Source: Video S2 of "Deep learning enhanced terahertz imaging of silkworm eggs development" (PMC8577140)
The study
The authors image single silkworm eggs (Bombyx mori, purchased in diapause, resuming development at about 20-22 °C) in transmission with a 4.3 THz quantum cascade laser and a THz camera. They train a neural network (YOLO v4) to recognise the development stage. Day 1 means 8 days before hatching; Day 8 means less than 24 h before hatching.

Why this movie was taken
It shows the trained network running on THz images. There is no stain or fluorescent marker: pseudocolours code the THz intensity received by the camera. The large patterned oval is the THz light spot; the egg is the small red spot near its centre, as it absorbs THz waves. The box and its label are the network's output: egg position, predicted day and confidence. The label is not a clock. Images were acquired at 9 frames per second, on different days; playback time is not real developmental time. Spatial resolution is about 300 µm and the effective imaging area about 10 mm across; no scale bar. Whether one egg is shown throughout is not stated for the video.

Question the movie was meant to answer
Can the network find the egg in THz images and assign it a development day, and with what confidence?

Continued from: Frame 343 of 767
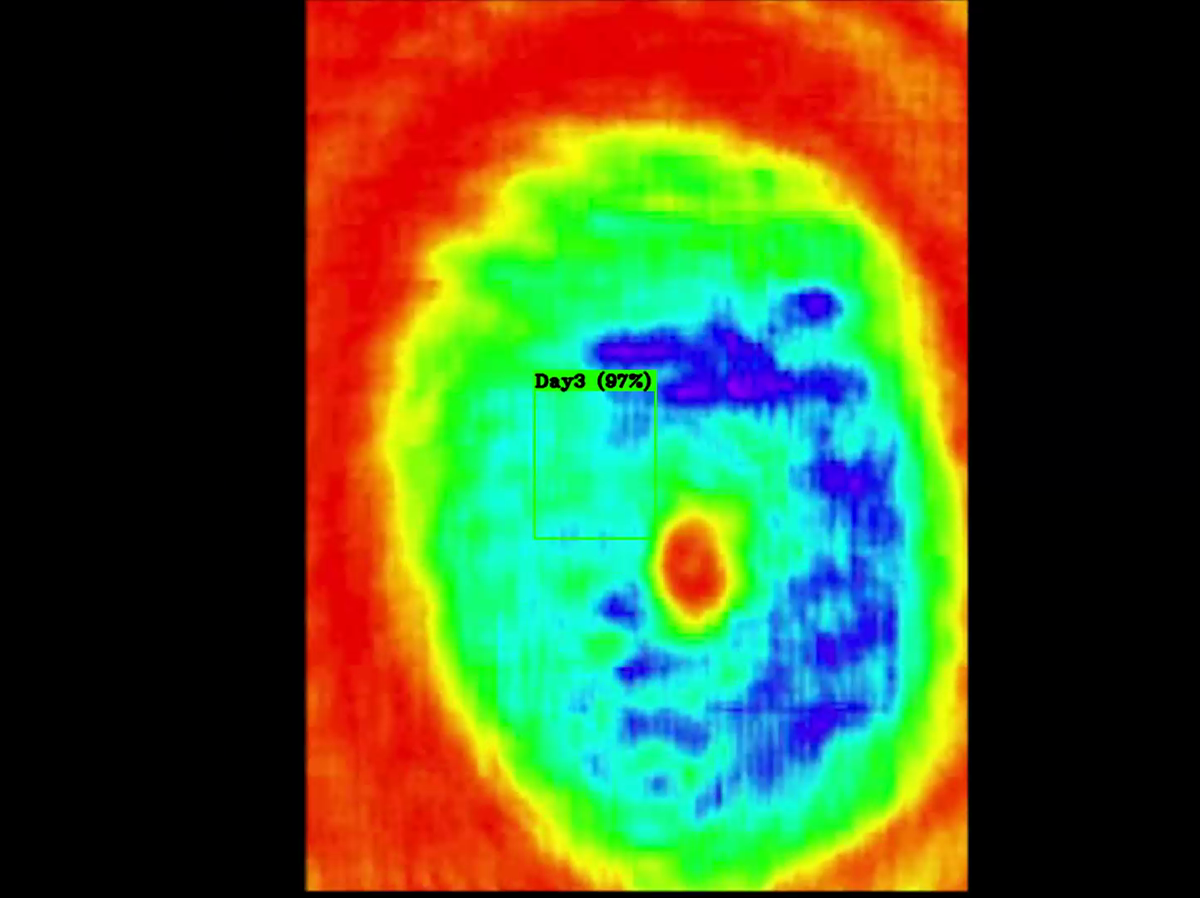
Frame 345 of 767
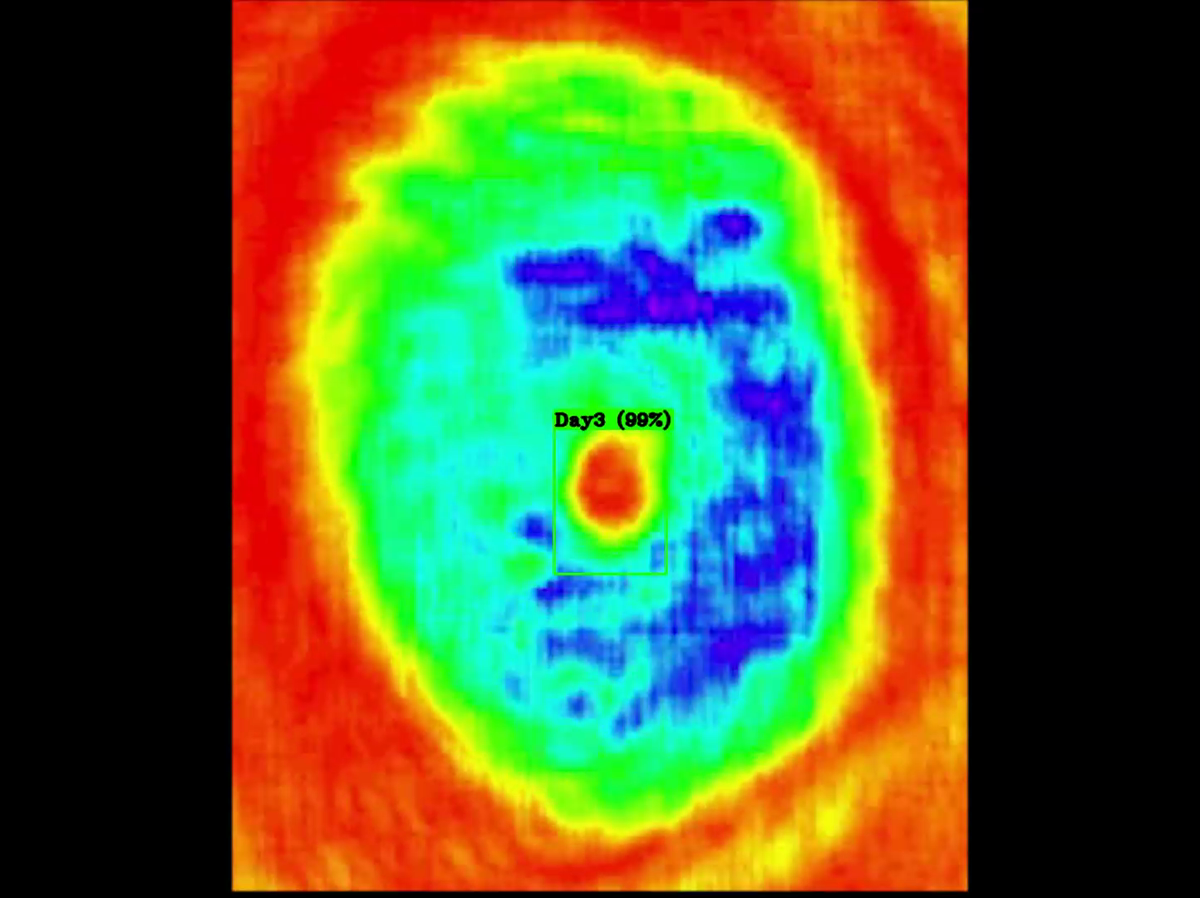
The egg does not visibly change: its oval, water-rich core keeps the slightly more transmitting centre, nearly the same size and nearly the same place relative to the beam pattern, while both shift together back across the image. These two views resemble each other more closely than almost any other pair so far, so this is probably one egg seen twice in the same placement, and the displacement is not movement by the embryo. If these are consecutive acquisitions, they span about 0.2 s, whereas tissue growth, yolk use and water loss across the shell generally take hours to days.

The box now encloses the egg, with extra space below, and the call stays Day 3, rising from 97% to 99%. The egg came back to the box much more than the box went to the egg, which fits a box drawn without regard to the shift. The call therefore does not show that the network had followed the egg. The two-point rise reports no maturation, and limbs or organs remain unresolved.

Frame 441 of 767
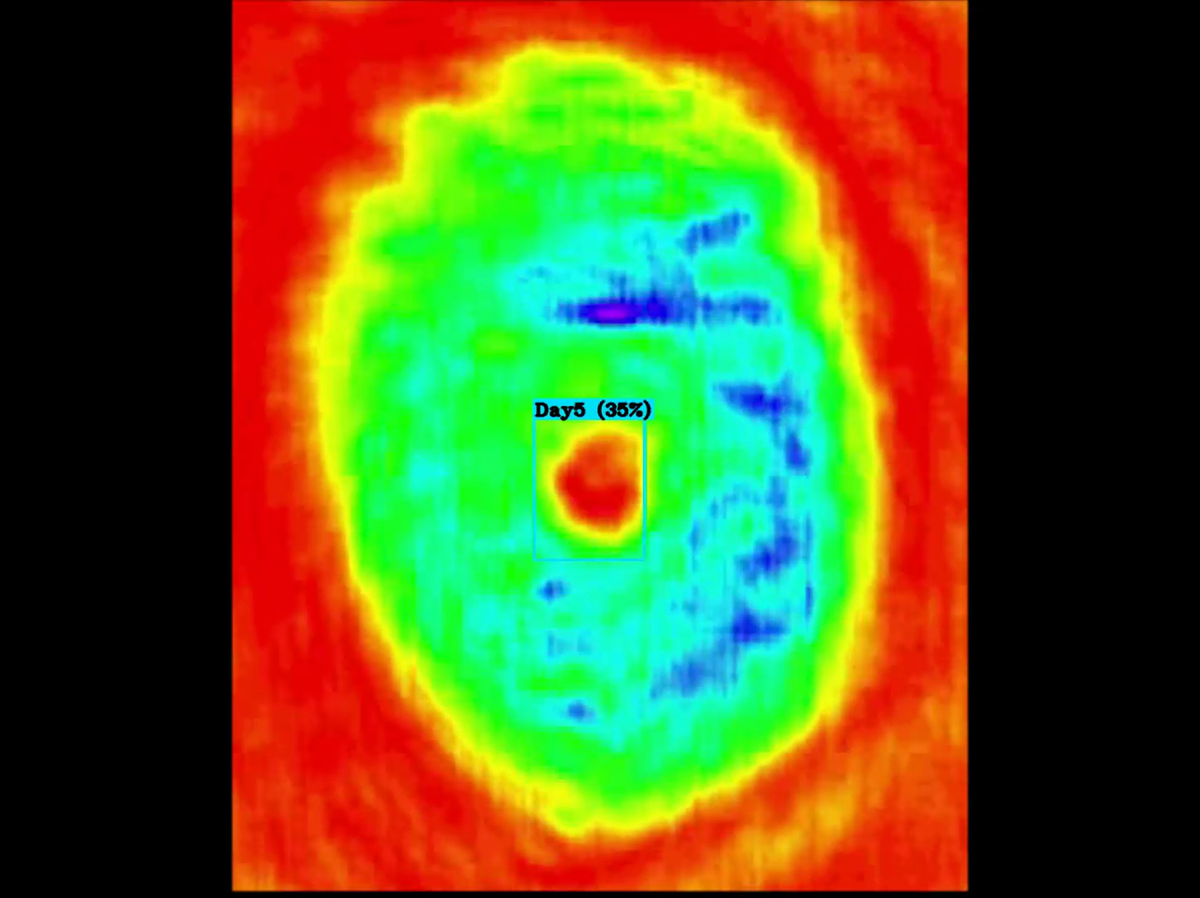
The egg still absorbs as a water-rich body, and its contents look uneven in the last view: a strongly absorbing crescent borders a more transmitting area toward the opposite side. Around its turn, a silkworm embryo closes its back over the remaining yolk and takes it into the gut, which would rearrange wet tissue and yolk. But almost every view in this interval is paler toward that same end, in differently shaped cores, so this crescent looks like a strong case of a standing bias in placement or light. It is also near the resolution limit, and a tilted dimple or diffraction could make it; it is not a visible embryo.

Day 3 remains the dominant call for most of the interval, usually at 90-99% but as low as 42%, broken by a Day 4 at 99%, Day 5 up to 94% and a Day 7 at 36%. Near the end Day 4 takes over in a run of views at 82-100%, before the last view reads Day 5 at only 35%. The switch comes between one view and the next, far too fast for an embryo to age a day, so it probably marks a change to pictures of older eggs. Several boxes cut the egg without any image shift, so shifting cannot explain every location error.

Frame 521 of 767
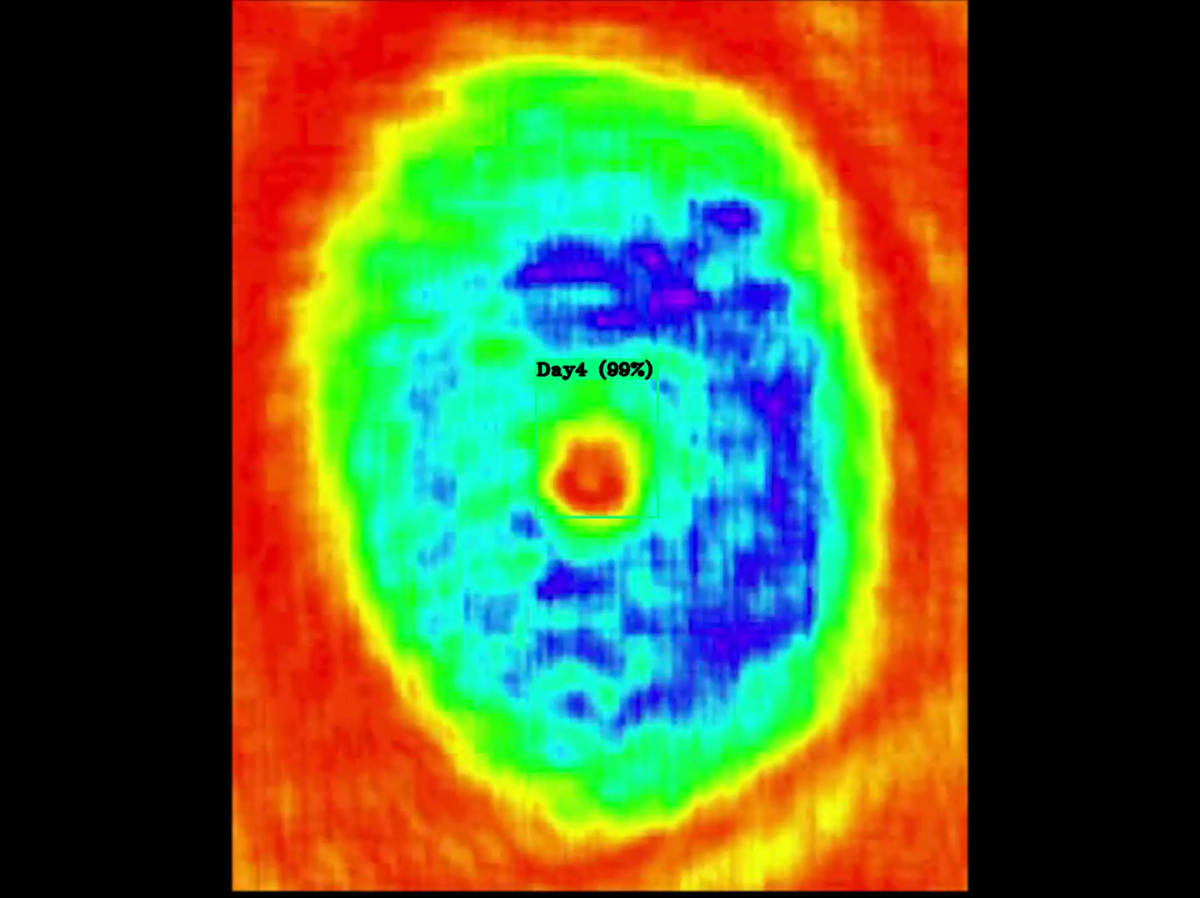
The egg remains a compact, water-rich absorber, and a strongly absorbing crescent appears again, now as a U around a more transmitting centre. Moth embryos generally lie immersed in yolk, so a curved, wet embryo beside lipid-rich yolk could in principle give this shape. However, the solid oval eggs in between are also called Day 4 at 99%, so the crescent is not needed for that call, and its thick side faces the same way as the darker side of nearly every other view. Similar egg placement, a fixed optical bias or a dimple remains likelier than an outlined embryo.

The final core is paler under a much brighter beam than most of this interval had, probably without water loss. Day 4 dominates, mostly at 80-99%, with lows of 44%, 53% and 66%. The exceptions last one view each: Day 7 at 68% and again at 99%, and Day 2 at 42%. Day 7 is a day or two before hatching, when an embryo is nearly a larva, and an egg could not reach it and return, so the 99% call is probably a confident error. Five days before hatching, the embryo is probably building organs and preparing to turn; neither is resolved.

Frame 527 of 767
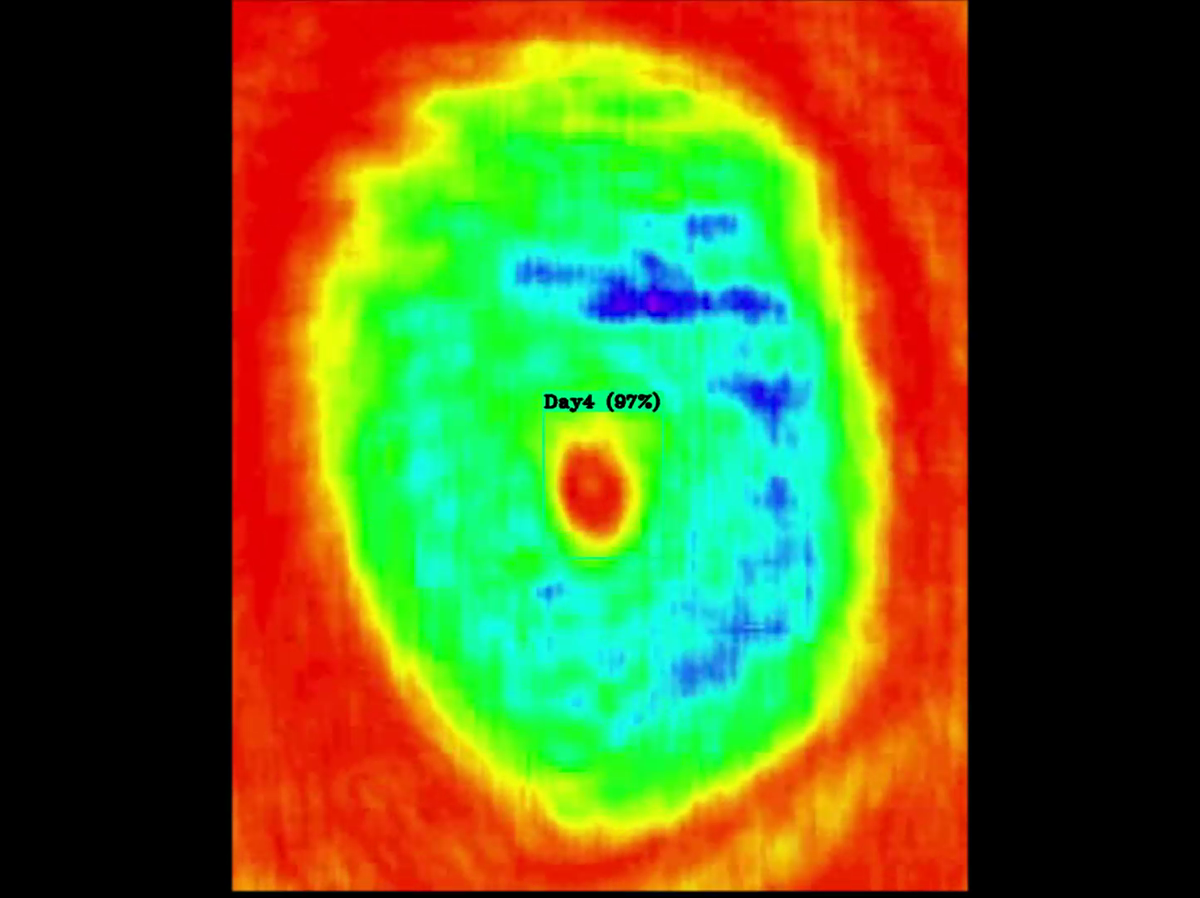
The egg stays a water-rich absorber, but its sharp U-shaped crescent is gone within two frames, leaving a narrower core under almost the same beam pattern. A silkworm embryo takes hours to turn and resorb yolk, so it could not rearrange wet tissue this fast. A changed view or another egg is likelier, which weakens the crescent further as an embryo outline; the core still transmits a little more toward the same end, as before. It then darkens as the beam dims, without needing a gain in water.

The narrower egg is called Day 6 at 89%. The next, elongated one carries a Day 4 label at only 29% over a box drawn twice, once in the Day 6 colour, so the network was probably offering two ages for one egg. The final oval one is Day 4 at 97%. The beam barely changed at the Day 6 call, but one view cannot show that the egg's shadow drove it. By Day 6 the embryo has probably turned and is nearing the head darkening seen by eye before hatching. Terahertz absorption, dominated by water, would hardly register that pigment, leaving the network with coarser cues.

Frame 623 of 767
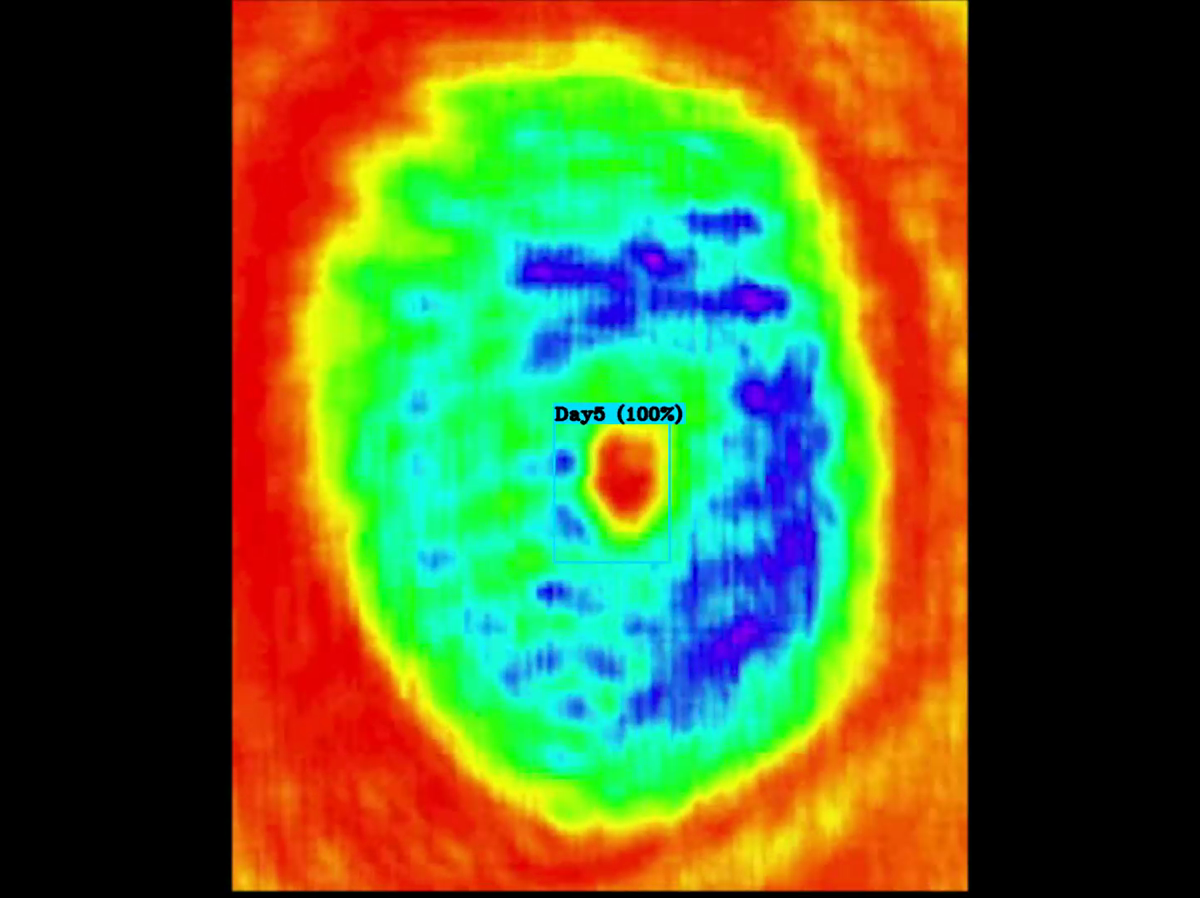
The egg remains a water-rich absorber, but its contents again look uneven: nearly all views are paler toward the same end, and the last transmits more at one corner there. Yolk lipid beside wetter tissue could do this, but recurrence across differently shaped cores and different called days favours similar placement or an optical bias. More uniform eggs are also called Day 5, so that call does not need the pattern. The smaller final core under a brighter beam need not mean drying.

The dominant call passes from Day 4 to Day 5 a little before the middle of this stretch and then holds, often at 95-100%. Around the handover and after it come isolated late calls: Day 7 five times, three of them at 94-99%, Day 6 twice, and Day 8 once at 98%. Day 8 means an egg within a day of hatching, with a formed larva inside, yet the neighbouring views return at once to Day 5. These are probably confident errors, so a score near 100% measures the network's certainty rather than its accuracy. In insect embryos generally, oxygen demand rises as organs mature, so more gas crosses the shell and some water escapes with it. Such a gradual loss might alter the shadow across days, but it cannot be measured here.

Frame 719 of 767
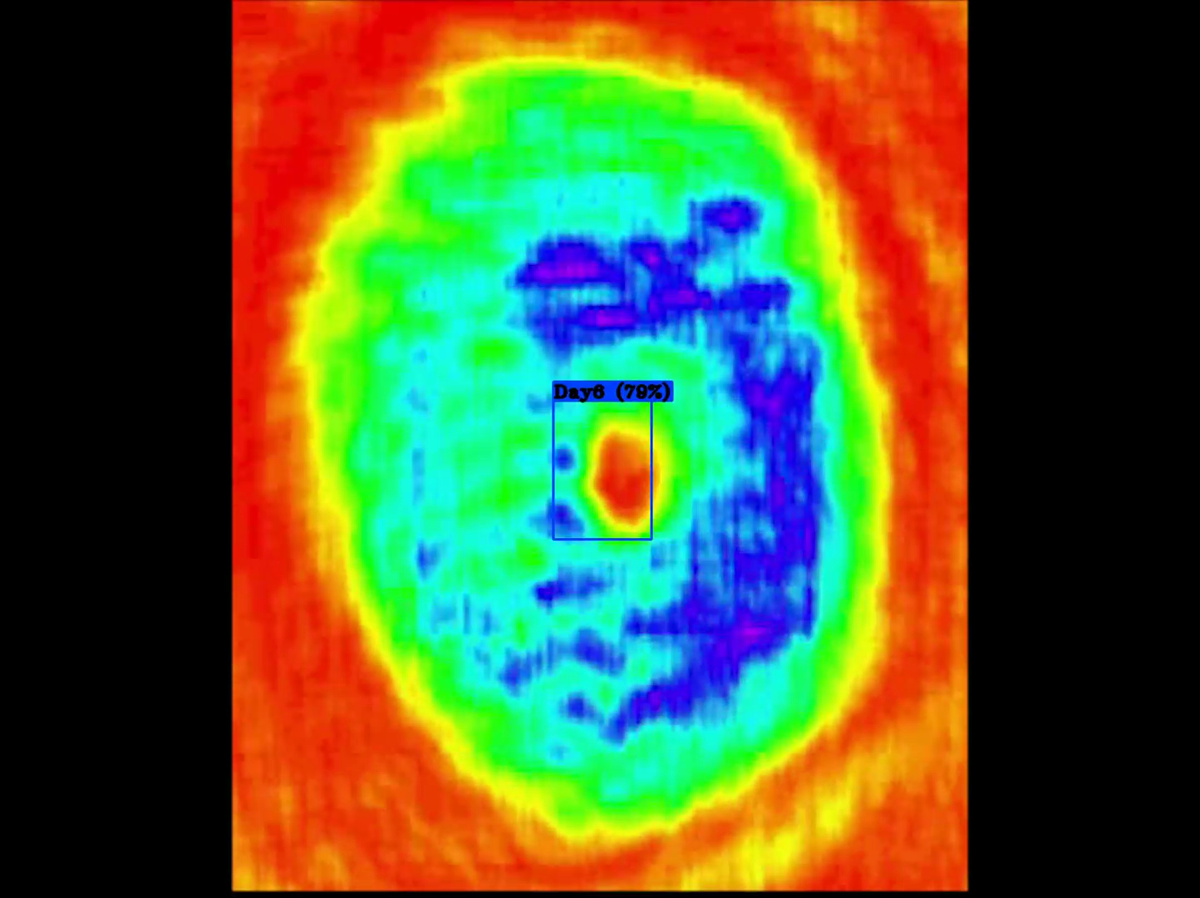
The egg remains a compact, water-rich absorber, and no lasting developmental change can be followed. Its contents stay uneven at the end, absorbing most toward the lower end and less above, as in nearly every view here whatever the call, so that pattern cannot separate ages. The last core is slightly paler than in the preceding view, but its outline differs too, so another view or egg explains this better than drying.

Day 5 is the call in most views, usually at 90-100%. Day 6 interrupts it at 93%, 95% and 65%, and Day 8 at 79% and 59%, each for a single view, until the last two views are both Day 6, at 62% and 79%. Those two are too few to establish an advance. By Day 6, three days before hatching, the silkworm embryo has probably turned and is maturing its gut, muscles and cuticle. In silkworm embryos at 25 °C, tracheae become visible at about 160 hours after laying and air bubbles appear inside the egg soon after (PMC10215591). Gas replacing liquid would absorb less terahertz, but such fine tubes are far below this resolution, and no step in paleness is seen.

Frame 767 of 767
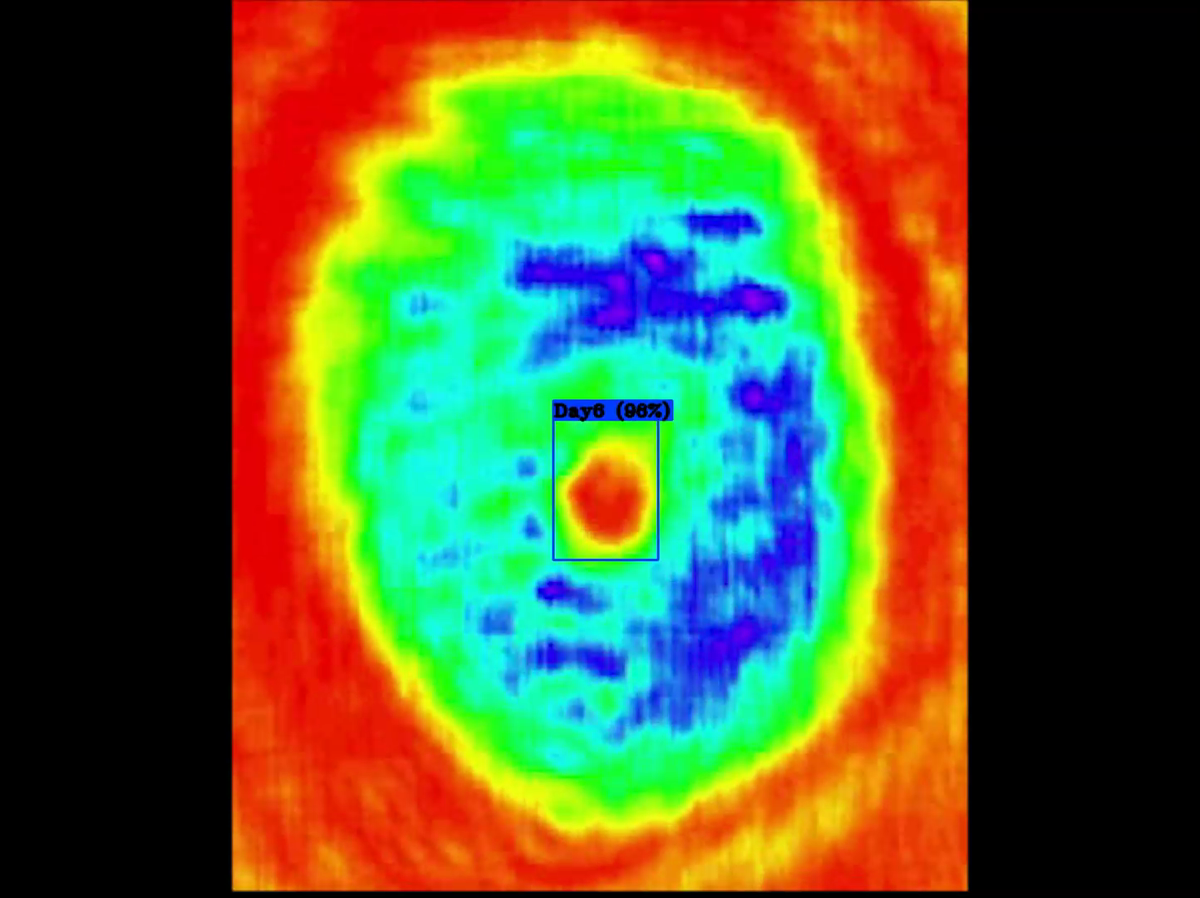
The egg is still full of water-rich tissue when the movie ends, and hatching is not shown. In silkworms generally, the nearly formed larva swallows leftover yolk and serosa before chewing through the chorion. That moves material into the gut, but most of the water stays in the egg until the larva leaves; an empty, dry shell would probably transmit far more than this dark core does.

The call is Day 6 in five views of six, at 51-99%, through broad, squarish, tall and rounded cores, with or without a paler centre, so no single outline sets it. Day 5 returns three times, once at 97%, and a single Day 7 at 100% comes just before the final Day 6 at 96%. An egg cannot advance a day and go back between views, so that 100% is probably a confident error.

The beam is brighter through most of this run than in nearly all earlier views, and the dark cores are on average smaller. That is what stronger light alone would do to a shadow's edge, so the smaller core is not evidence of water loss. It also means that illumination could be helping to set the call. The changing shapes still suggest separate views or eggs, so neither the embryo's true age nor any maturation can be confirmed.

